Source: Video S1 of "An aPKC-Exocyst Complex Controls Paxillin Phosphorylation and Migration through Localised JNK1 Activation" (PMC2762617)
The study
The authors scratch confluent monolayers of normal rat kidney cells (NRK-49F) and study how the cells migrate into the wound. They ask what the atypical protein kinases C (aPKCζ and aPKCι), the Exocyst complex and the scaffold protein Kibra do in this migration, mostly by knocking proteins down with siRNA.

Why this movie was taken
It is the control of a pair; the other movie shows cells treated with siRNA against PKCζ/ι. Here the siRNA targets luciferase, so no cell protein is meant to be depleted. Cells express GFP-Paxillin (white on black), a tagged focal adhesion protein. The monolayer was wounded 60 h after siRNA transfection and 48 h after GFP-Paxillin transfection. TIRF microscopy shows only fluorescence close to the coverslip. One image per minute for 1 h; the file has 90 frames, about 63 of them distinct, so some repeat. Single panel, no printed clock, no scale bar. The direction of the wound is not stated.

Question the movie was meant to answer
How do the GFP-Paxillin structures behave over time in a control cell after wounding?

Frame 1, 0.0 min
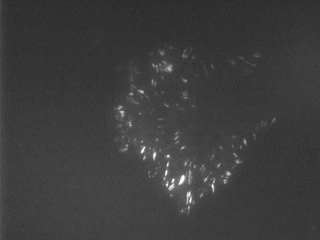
This NRK cell holds the glass through focal adhesions, in which integrins gripping the matrix outside are coupled to actin bundles inside by paxillin and other adaptors. In migrating fibroblasts generally, small nascent adhesions form under the advancing lamellipodium. Some disassemble within minutes, while others elongate under myosin tension, carry traction and must later be released so that the cell can move on. Paxillin is also a docking site for kinases such as FAK that drive this turnover. The movie will test how fast adhesions form and dissolve in a control cell with its aPKCs intact, the baseline for the knockdown.

The cell is already spread and adherent, with paxillin gathered in dozens of separate plaques, mostly near its margins and sparse beneath its middle. Large, elongated plaques cluster at one tapered corner, many pointing roughly toward its tip, as expected where stress fibres pull on mature adhesions. Along the adjoining blunt lobe, plaques are smaller and more dot-like, probably younger, and a tiny ring of dots lies outside the line of large plaques. Neighbours are probably present but unlabelled. With the wound's direction unknown, one frame cannot show which margin leads, or whether the large plaques are stable or about to be released.

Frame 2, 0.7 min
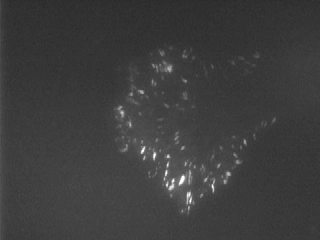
The cell's adhesions did not change: the large plaques at the tapered corner, the smaller dots along the blunt lobe and the ring of dots all keep their places and outlines, and no margin has advanced or withdrawn. This frame is almost certainly the first exposure repeated, slightly softened by compression, so plaques that look fused have not merged and it says nothing about turnover.

The scale of what to expect comes from other cells. In NIH 3T3 fibroblasts most paxillin adhesions exist for less than ten minutes, although many live longer (PMC3136503), so real assembly and loss should show over the next several exposures. Within a standing adhesion most bound paxillin exchanges with the cytoplasm within seconds, while about a fifth stays immobile for minutes (PMC2627934), so a constant plaque can still be renewing most of its parts. Which margin leads, and which plaques are about to be released, remains open.

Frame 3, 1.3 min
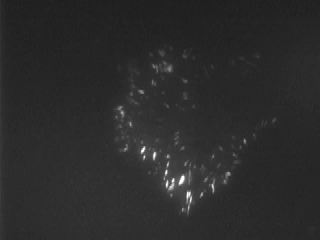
The cell's adhesions are beginning to behave differently from one another, the first hint of turnover. The largest plaques near the tapered corner keep their places and outlines. The ring of dots outside them has lost most of its paxillin signal, and one plaque on the flank running away from the corner has faded while its close neighbour stays strong. A small plaque at the very tip and another beside the large cluster instead look slightly stronger.

The whole field, background included, is darker, so general fading of weak plaques cannot be read as disassembly. Only the uneven changes are informative, and they need confirmation in later frames. If they hold, small, probably young adhesions are losing paxillin within about a minute while plaques under tension persist. Local lifting of the membrane out of the TIRF layer could also dim the ring. No margin has clearly moved, so the leading side remains unknown.

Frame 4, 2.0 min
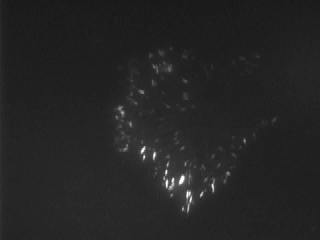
The cell is keeping its strongest grips while its weaker ones keep changing, which supports the uneven turnover suspected earlier. The large, elongated plaques at the tapered corner hold their positions and shapes. On the flank running away from the corner, several small plaques have lost more paxillin, as has the innermost plaque of the nearby chain, while one beside the corner is brighter and slightly longer. The outermost dots of the former ring are gone, leaving a faint short row closer to the large plaques.

The background has darkened again, so the dimming is only partly disassembly, but the plaque that brightened cannot be explained that way. It is probably recruiting paxillin as tension on its actin bundle builds, whereas weakly loaded adhesions nearby come apart. The loss of the outer dots fits a small local withdrawal of the margin, though lifting from the glass would look the same. No coordinated advance shows yet.

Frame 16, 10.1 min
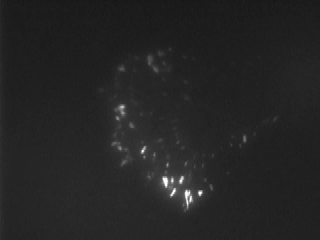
The cell is redistributing its grip: adhesions dissolve along the flank running away from the tapered corner, while new ones form at the blunt lobe's margin. Most small flank plaques near the corner go by about 6 min. A strong one beside them first gains paxillin, begins to weaken at about 7-8 min and has lost most of it by 10 min. The faint plaques on the far side and many inside the lobe also disappear, while paxillin gathers in new or stronger plaques at the lobe's outer edge, some beyond its former outline.

Within the corner, a small dot grows into a strong, elongated plaque and a larger one thickens as their neighbours fade, so fading of the image cannot explain the pattern. Remaining plaques probably take up load, which favours growth. Some once-bright plaques have shrunk or dimmed, so the earlier picture of strong grips persisting was too simple. The lobe is probably the leading side and the flank is probably retracting, though lifting of the membrane there could also contribute.

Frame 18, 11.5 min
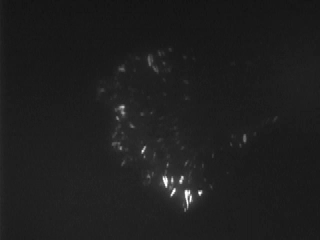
The cell is testing new ground at several places along its lobe while keeping its strong grips. Beyond the lobe's outer edge, a faint dot of paxillin has strengthened within a hazy patch, although the background is slightly darker. Another weak patch has spread outward from the small plaques between the lobe and the tapered corner. Haze with faint dots fits thin membrane pressed to the glass and starting nascent adhesions, probably under small, Rac-driven protrusions, but membrane settling closer to the glass would look similar.

Between these two sites, an earlier hazy cluster at the lobe's edge has lost most of its signal, leaving one thin streak. Probably most of its young adhesions dissolved and one aligned with an actin bundle. The large plaques near the corner barely change in these 1.4 min, while the remaining flank plaque beside them fades further. This supports a leading lobe with patchy protrusion, though no sustained advance is visible yet.

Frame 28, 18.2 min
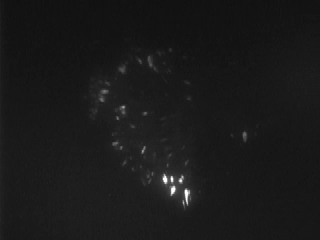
The cell is turning one exploratory protrusion into a firmer foothold. Beyond the lobe's outer edge, the hazy patch seen earlier spreads outward by about 15 min. Paxillin then concentrates in short plaques along its inner side, while faint dots appear farther out by 18 min. This order fits a thin lamellipodium that seeds nascent adhesions, some of which mature behind its edge as actin bundles pull on them. The plaques brighten as the background darkens, so they are recruiting paxillin, and the lobe now shows a sustained local advance.

Meanwhile, the flank keeps letting go. The plaque beside the tapered corner fades over about 3 min and is essentially gone by 15 min, and the weak plaques at the far end disappear later. The one plaque that persists there is larger than at the start and creeps steadily inward from the old flank line, while plaques elsewhere stay put, so it is probably being pulled or is adding paxillin at its inner end.

Within the corner, one large plaque thickens while the tip plaque and its thin neighbour begin to lose paxillin. This supports protrusion at the lobe with release along the flank, but the corner itself has not let go.

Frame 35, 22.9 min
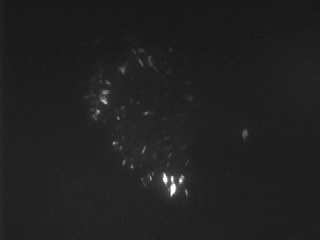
The cell has begun to release the tapered corner itself, the step missing until now. The large tip plaque narrows and shortens steadily from about 18 min, then loses most of its paxillin between 22.2 and 22.9 min, leaving a faint remnant in place. The thin plaque beyond it also fades. The tip plaque therefore mostly dissolves, from its outer end and sides, rather than sliding inward, and the adjacent plaque, which grows longer and thicker, probably takes up its load. Such selective loss is not bleaching. FAK-dependent disassembly, calpain cleavage or tension pulling integrins free could all contribute, as could membrane lifting.

At the lobe, paxillin builds in plaques across the newly gained ground, while a cluster just behind them largely dissolves by about 21 min. A thin streak also lengthens elsewhere along the lobe's edge. The cell is thus moving its grip forward, which strengthens the case for a leading lobe and a trailing corner, though most corner plaques still hold.

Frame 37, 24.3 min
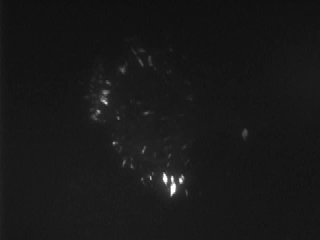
The cell continues the release begun at the tapered corner, but slowly and selectively. The remnant of the tip plaque thins and loses more paxillin in place, as expected if an adhesion is being dismantled rather than dragged inward. The large plaques beside it keep their positions and shapes, so the corner as a whole still holds. They are close to saturated in the image, so modest changes in their paxillin would not show.

Along the margin between corner and lobe, several small plaques dim or vanish while close neighbours stay, and one weak plaque on the flank side looks slightly stronger. The background is darker again, so the faintest losses are uncertain, but this unevenness fits continued turnover of weakly loaded adhesions.

At the lobe, the plaques on newly gained ground persist without clear further advance. The cell is probably consolidating this foothold, though 1.4 min is too short to call it a pause.

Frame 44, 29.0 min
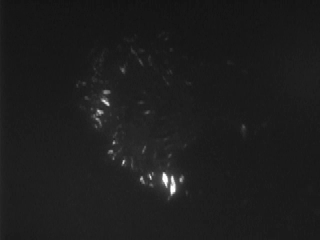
The cell is widening its advance: new adhesions now form not only at the lobe but also along the margin running down to the tapered corner. By 27 min, paxillin gathers in plaques just outside the earlier dots there, and these brighten by 29 min. Nearer the corner, weak plaques strengthen, with a brief haze beyond them at 28.3 min that probably marks a small lamellipodial protrusion.

On the lobe, faint dots appear or strengthen farther out while plaques behind them sharpen and lengthen, consistent with young adhesions maturing as actin bundles pull on them. Not all persist, since older streaks elsewhere along the lobe fade.

At the corner, the flank-side plaque shrinks, the thin one near the tip almost disappears, and two neighbouring large plaques now form one long plaque, perhaps by growing together. The isolated far-flank plaque dims and then, within about 2 min, moves inward faster than before: its inner end brightens while its outer body fades to a tail. That is remodelling under probable contractile pull, with gain at one end and loss at the other. With new adhesions so close by, the corner looks less like a simple tail than I suggested, and may be the side end of a broad leading margin.

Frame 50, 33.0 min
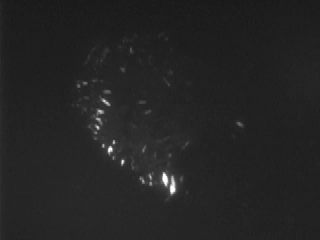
The cell is joining its separate footholds into a nearly continuous advancing margin. Between the lobe and the stretch leading to the tapered corner, small adhesions fill the gap. New dots of paxillin appear just outside the older ones from about 31 min, and one plaque there brightens strongly and becomes more compact. Farther along the lobe, outer dots strengthen and fine streaks form, while larger plaques behind them narrow or dim. The background is slightly brighter, but these opposite changes point to real turnover as the front gains ground.

On the opposite side, the isolated far-flank plaque continues inward by about half its length, loses its outer tail, turns until it points toward the cell body and brightens. It began in the unbroken row of flank plaques, so it is probably this cell's own trailing adhesion, realigned by contractile pull. In other cells, local myosin activity can make adhesions slide inward before they disassemble (PMC11217342). Assembly at the inner end and loss at the outer end would look similar.

The two large corner plaques still hold, while their small flank-side neighbour fades. This supports a broad leading margin ending at the corner.

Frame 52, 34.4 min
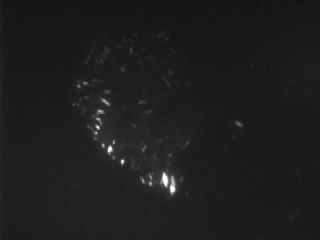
The cell keeps its front in place and adds a little new grip at its outermost edge. On the lobe, dots of paxillin at the very rim strengthen and become distinct although the background is darker, so they are probably nascent adhesions gaining paxillin under thin membrane. The row of plaques behind them holds its positions, with no clear further advance in these 1.4 min.

At the tapered corner, a small plaque appears against the lobe-facing side of one large plaque, either a new adhesion or a side branch of the old one. The two large plaques stay put, while the faint streak beyond the tip nearly vanishes. A weak plaque under the cell's middle also dims, but this may be partly the overall darkening.

The isolated far-flank plaque moves slightly farther toward the cell body without losing paxillin once the darker background is allowed for. It is still a working adhesion being drawn inward rather than one in the course of release, which fits sliding under contractile pull.

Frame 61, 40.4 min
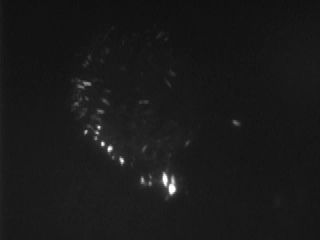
The cell is replacing its older front adhesions with ones farther out. Outside the row of lobe plaques, a new adhesion appears by about 37 min and strengthens steadily. Farther along, rim dots lengthen into short streaks and the pair of outer plaques grows longer, roughly along the inward direction, as expected when actin bundles pull on young adhesions. Meanwhile several plaques in the row behind shrink or dim, and one small inner plaque fades away between about 34 and 39 min. The background is darker, but the gains at the rim show that paxillin grip is really moving forward.

Beneath the cell, one weak plaque fades while another lengthens backward, away from the lobe, so an adhesion left behind the front can still be remodelled, probably by the bundle attached to it.

At the tapered corner, one large plaque thickens at its tipward end while its inner part thins, and the other narrows slightly. Their small flank-side neighbour is lost, so even these long-lived grips are being remodelled, probably as load shifts between them. The isolated far-flank plaque creeps slightly farther toward the cell body, still consistent with slow sliding under contractile pull.

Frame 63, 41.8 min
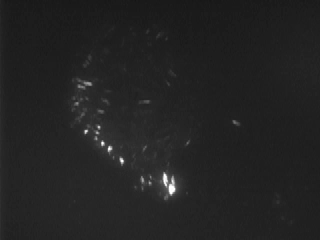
The cell is extending its grip outward beside the tapered corner, where protrusion had lagged behind the lobe. Beyond the pair of small plaques next to the large ones, a faint haze of paxillin at 41.1 min is followed by distinct dots at 41.8 min. This order fits thin membrane spreading over the glass and seeding nascent adhesions, and supports the corner as the side end of the front. Dots also become clearer along the lobe's rim, with a faint one slightly farther out, while the chain of compact plaques between lobe and corner holds its place.

Farther inside the lobe, some older plaques lose paxillin although the background is slightly brighter, so their dimming is probably real disassembly. The image is also sharper, so thinner plaques and newly visible faint streaks under the cell are weak evidence of remodelling. The isolated far-flank plaque barely moves, so any sliding is slow or intermittent.

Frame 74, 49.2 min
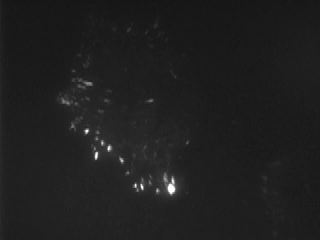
The cell takes a bolder step forward, placing grip beyond its front at several sites. Outside the chain between lobe and corner, faint paxillin at 43-44.5 min becomes dots by 45.8 min and a strong, elongated plaque by 47.9 min, so an adhesion matures there within about 5 min, probably as actin bundles pull on it. Several chain plaques behind it dim. On the lobe, a cluster of dots spreads well past the old rim, fitting a local lamellipodium seeding nascent adhesions. Small plaques also strengthen beside the corner.

Beneath the cell's middle, one plaque gains paxillin as it moves backward by about its own length, leaving a faint trace at its front end. It is probably sliding or treadmilling along the pull of its bundle, so not every old adhesion stays fixed to the glass.

At the corner, one large plaque loses much of its paxillin while its neighbour becomes compact and stays bright, another selective release. The isolated far-flank plaque stops moving and loses its paxillin within about 3 min, essentially gone by 47.9 min, consistent with rear detachment. Beyond it, faint dots that probably belong to another, weakly expressing cell become more numerous and spread toward this one.

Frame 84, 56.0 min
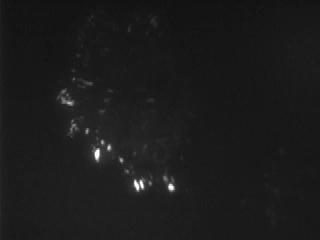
The cell is shifting its strongest grip from the old corner plaques to younger adhesions along its front. The plaque outside the chain, absent before about 43 min, widens and lengthens into one of its brightest adhesions. The pair beside the corner enlarges slowly, then markedly between 52.6 and 56 min, as the remaining large corner plaque shrinks and its two inner companions dim. Load is probably passing to the new plaques, where tension favours growth, although force is not measured here.

On the lobe, the outer cluster of dots condenses into brighter plaques, and the neighbouring cluster seeds dots slightly farther out. The older plaques behind them and one beneath the cell's middle lose paxillin. The background is slightly darker, but the gains at the front show real redistribution.

Not every attempt succeeds: a faint dot appears beyond the small plaque between pair and corner at about 51 min, but both are gone by 56 min. The last small flank dot also almost disappears, consistent with continued release there.

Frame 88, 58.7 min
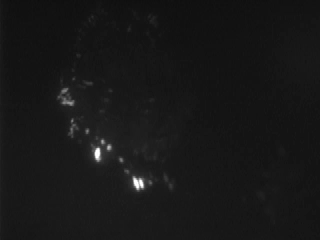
The cell finishes letting go of its last strong corner grip. The remaining large plaque, already much reduced, shrinks and dims by 57.3 min, loses most of its paxillin by 58 min and is a faint remnant at 58.7 min. It fades in place, so the adhesion comes apart rather than sliding inward. One inner companion holds until 57.3 min and then fades, while the other is already nearly gone, so the loss runs through the whole group. The pair nearby stays bright and widens slightly, which rules out image fading and fits a transfer of load, although membrane lifting at the corner could contribute.

At the front, the plaque outside the chain holds, the outer lobe cluster condenses a little more and a faint streak appears beside it, while weak plaques beneath the cell dim. The corner was therefore eventually a release site, and the pair now marks the side end of the front. This plaque had grown from a small dot early in the movie, so in this control cell even an adhesion built up over many minutes can be taken apart within a few.

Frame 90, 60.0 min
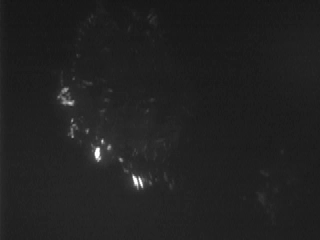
The cell keeps its front grip while small adhesions behind it lose more paxillin. In the chain between lobe and corner, the small plaques behind the bright outer one dim and shrink, as do the plaque leading toward the pair and the small one on the pair's flank side. The background is slightly brighter and the image sharper, so these losses are probably real disassembly. The last corner remnants also stay faint, with no sign of paxillin returning.

The outer lobe clusters, the bright chain plaque and the pair keep their places. The pair looks narrower and faint streaks appear beneath the cell's middle, but sharper focus can explain both, as it can the clearer dots of the probable neighbour.

Over the hour, this control cell repeatedly built adhesions at its front and dissolved older ones, some within minutes. Whether that turnover needs aPKC can only be judged against knockdown cells.

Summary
Focal adhesions couple integrins gripping the matrix to contractile actin bundles; paxillin is one of their adaptors. To move, a cell must build adhesions in front and dissolve older ones behind. At 0 min this cell holds the glass by dozens of plaques along the lobe, tapered corner and flank. By 10 min most near-corner flank plaques have dissolved, while paxillin gathers at the lobe's edge. From 11 to 18 min, haze and dots beyond the lobe mature into plaques. The corner's tip plaque dissolves at about 18-24 min. New adhesions also form between lobe and corner by 29 min, making a broad front. The far-flank plaque creeps inward from the start, moves faster and turns at about 27-33 min, and is gone by 47.9 min. Beyond the front, a plaque matures within about 5 min (43-48 min). The last strong corner plaque, grown from a dot early on, shrinks from about 50 min and is gone by 59 min. At 60 min the brightest adhesions lie along the advanced front. Tension probably guides which adhesions grow or dissolve, but force was not measured.

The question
In this control cell, GFP-Paxillin structures are dynamic: they appear as dots at the front, some enlarge into plaques, and older ones dissolve, mostly in place but a few after moving. Only about 30% of plaques still have paxillin at the same spot 20 min later, and almost none of the starting plaques do at 60 min. The movie answers this clearly for one cell: compare 0, 10.1, 29.0, 41.8 and 60.0 min, with 43-48 min for assembly and 50-59 min for loss. It answers only partly for rates, because images are a minute apart, brightness and focus drift, the brightest plaques saturate and TIRF cannot fully separate disassembly from membrane lifting. The wound's direction is unstated, so movement into it is inferred. In the paired knockdown movie about 50-70% of plaques keep their place over 20 min, which fits slower turnover without aPKC. That is one brighter cell with denser plaques, so the requirement needs more cells.

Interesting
1. The last large corner plaque shrinks while the nearby pair and the plaque outside the chain enlarge. Load transfer may link them, but the changes overlap in time, so the movie does not show which drives which. Traction force microscopy, or laser-cutting the pair's actin bundles, could test it.

2. Adhesions seem to be removed in two ways: corner plaques dissolve in place, whereas the far-flank plaque moves inward by more than its own length before vanishing, and one beneath the cell's middle shifts backward and then dims. Contractile sliding could explain this, but assembly at one end and loss at the other would look similar. I am confident of the movement, since plaques elsewhere stay put; the far-flank plaque began in this cell's flank row, so it is probably its own. Faster TIRF and myosin inhibition would help.

3. The front advances in patches, and by 60 min a few compact clusters and large plaques hold most of its bright paxillin. Local Rac activity or membrane delivery might set these sites. The patchiness is clear, although fading may hide weak adhesions. A Rac biosensor or Exocyst marker imaged with paxillin could show which comes first.

